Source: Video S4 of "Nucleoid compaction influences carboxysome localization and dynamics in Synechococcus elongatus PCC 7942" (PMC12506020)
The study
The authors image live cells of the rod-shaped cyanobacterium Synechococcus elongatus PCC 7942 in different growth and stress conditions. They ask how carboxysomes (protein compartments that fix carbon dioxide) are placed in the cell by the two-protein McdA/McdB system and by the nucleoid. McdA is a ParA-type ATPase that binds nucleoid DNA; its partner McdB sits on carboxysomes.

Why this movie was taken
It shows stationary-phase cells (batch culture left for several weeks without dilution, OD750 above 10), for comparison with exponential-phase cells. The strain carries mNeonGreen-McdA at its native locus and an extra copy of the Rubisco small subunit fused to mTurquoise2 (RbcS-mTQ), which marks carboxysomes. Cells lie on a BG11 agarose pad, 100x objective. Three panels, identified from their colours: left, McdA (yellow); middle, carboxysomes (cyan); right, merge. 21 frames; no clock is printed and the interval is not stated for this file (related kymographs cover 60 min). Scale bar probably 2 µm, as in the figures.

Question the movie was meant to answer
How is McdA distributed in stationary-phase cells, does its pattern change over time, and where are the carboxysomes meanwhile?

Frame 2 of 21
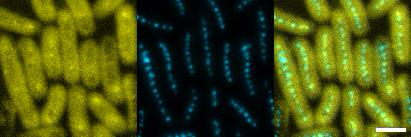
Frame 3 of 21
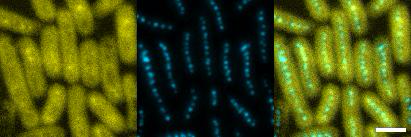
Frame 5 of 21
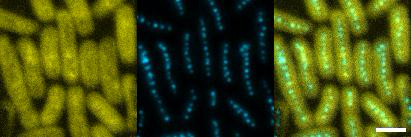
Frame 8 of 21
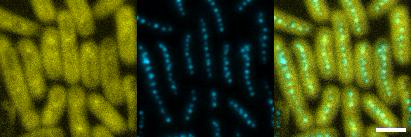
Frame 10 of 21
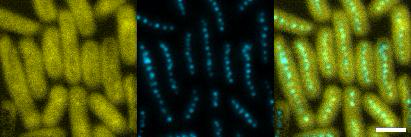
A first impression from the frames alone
McdA pool advances by stop-and-hop between sites along the carboxysome row. Seen: McdA is compact at the lower end in frame 4. In frame 5 the lower-end pool and a separate enrichment near midcell coexist. The midcell site holds through frames 6-7, a site above midcell takes over in frames 8-9, and signal is at the upper end in frame 11. A smooth travelling band should not leave two foci at once with weaker signal between them. Known: McdA is thought to release from DNA at McdB-bearing carboxysomes and rebind elsewhere. Inference: in stationary phase the compacted DNA or the individual carboxysome intervals may act as discrete wells, so the pool is exchanged between neighbouring wells instead of flowing. Coarse sampling could create apparent stops.

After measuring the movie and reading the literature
Positioning protein still crosses one stationary cell unevenly
In one of 12 measured stationary-phase cyanobacterial cells, a faint patch of the protein that positions carboxysomes crossed the cell from end to end in uneven steps although the protein is said to have stopped oscillating; whether it paused at carboxysomes or at lumps of DNA is untested or unsupported.

The stops cannot be tied to anything yet: they are not associated with carboxysomes (28 peaks, p=0.34, a check, a weak test), DNA was not imaged, and there is a single pass. What follows concerns movement only, in 1 of 12 measured stationary cells.

The movie is meant to show that McdA, the ParA-type ATPase that positions carboxysomes, has become diffuse in stationary phase. In most cells that is fair. In the long central cell the reader saw a pool go from the lower to the upper end between frames 4 and 11, with stops.

The movement is there. The main peak lies at 66, 46, 44, 44, 30, 32, 25 and 8 px. Two foci coexist in frames 5 and 7. Both halves of the cell width agree through frame 9, less well after. The pool stands about 20% above the cell mean against fluctuations of 3-6%; drift is at most 1.4 px. Shuffling the frames weakens the order (p=0.0005, 0.005, 0.016), but after allowing for 12 cells only the first stays clearly significant.

The movement is uneven. A five-site step model fits nearly as well as free positions (cost 0.476 vs 0.467), and constant-speed, cubic and even fifth-degree curves fit worse (0.786, 0.671, 0.560). Its grouping was chosen after seeing the data, and at roughly 3 min per frame (inferred) a band that sharply speeds up and slows down would look the same. Coexisting foci are weak evidence, since noise gives them in 3-79% of simulations.

Across cells, a directed pass appears in 2 of 12 stationary cells (uncorrected), 4 of 5 exponential cells and 1 of 2 ciprofloxacin cells. Dwelling followed by fast crossing is therefore ordinary McdA behaviour. The safest explanation is weak, intermittent relocation of the ordinary kind; release and rebinding are known from other work and untested here.

The paper says robust oscillation is lost, mentions a few non-oscillatory foci, and infers that McdA is no longer competent for dynamic nucleoid binding. Its stationary kymographs show foci switching on and off but no clear stepped pass, while oscillation scores spread widely. In prolonged darkness McdA foci are fixed, unlike this one. The nearest known results are McdA waves in growing cells, ParA flips between nucleoid lobes and ParF shuttling. New is one cell in which McdA still travels. Fast imaging with stained DNA over several passes would decide whether stops recur at DNA lobes.

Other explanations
1. Discrete wells (DNA lobes or carboxysome intervals), the reader's view: about 15%. For: holds at 44-46 and 30-32, two foci 20-24 px apart in frames 5 and 7, step model fits well. Against: McdA peaks in stationary cells are no nearer to carboxysomes than random (28 peaks, mean 2.14 px, null 2.29, 95% range 1.71-2.93, p=0.34), and here lie 1,1,1,1,4,6,1,6 px away; carboxysomes are about 6-7 px apart, so power is low. DNA wells and site reuse cannot be tested.
2. Smooth travelling band plus noise: about 8%. Constant speed and gentle acceleration fit poorly; a band that strongly speeds up and slows down is hard to tell from steps at this sampling. Two-focus frames alone are weak: simulations give two or more in 3-79% of runs.
3. Independent transient foci, ordered by luck: about 15%. For: only about eight frames, isolated later peaks, Fig S1F foci switching on and off, and two of three order tests losing significance after correction for 12 cells. Against: correlation p=0.0005 (about 0.006 corrected); the cell was named by the reader before my tests, but chosen from this same movie.
4. Drift, focus, bleaching or camera noise: below 2%. Against: drift at most 1.4 px, cell halves agree, neighbours do not share the pattern.

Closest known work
Nearest: PMC12506020 (source, opened): loss of robust oscillation and a few non-oscillatory foci in stationary cells. New relative to it: one cell in its own movie with a pool that moves end to end.
PMC6328274 (passages read): McdA wave on the nucleoid in growing cells; some carboxysomes pause at the wavefront. Same: a pool crossing the cell. Differs: growing cells, robust wave; in the passages read it is carboxysomes that pause.
PMC11067062 (passages read): F-plasmid ParA flips between nucleoid lobes, explained by constriction and cooperative binding. Same: exchange between DNA domains. Differs: E. coli plasmid, two lobes, DNA labelled.
PMC5389482 (passages read): ParF patch is compact at one nucleoid pole, stretches, then is compact at the other. Differs: E. coli plasmid system.
PMC12204374, PMC11321042, PMC10554743, PMC7555275, PMC8406218: search results only, not opened.

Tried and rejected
Drift and duplicated frames. Half-width replication. Frame shuffling for order. Peak-to-carboxysome distance: no association. Monotone-pass test in all 19 cells: cells 2 and 4 of 12 stationary at p=0.016, others p 0.066-0.97; it also missed exponential cell 5 (p=0.85) and ciprofloxacin cell 2 (p=0.72), so it is not fully sensitive. My earlier statement that no other cell showed any pass is narrowed: cell 2 has a candidate directed pass, not examined for steps. A first constant-speed simulation with spliced background strips gave p=0.20 for the residual and 76% for two double-peak frames; it was discarded because the joins created false peaks and was replaced by matched noise. Two-focus frames as proof of hopping: rejected as weak. Literature searches found no report of this case.

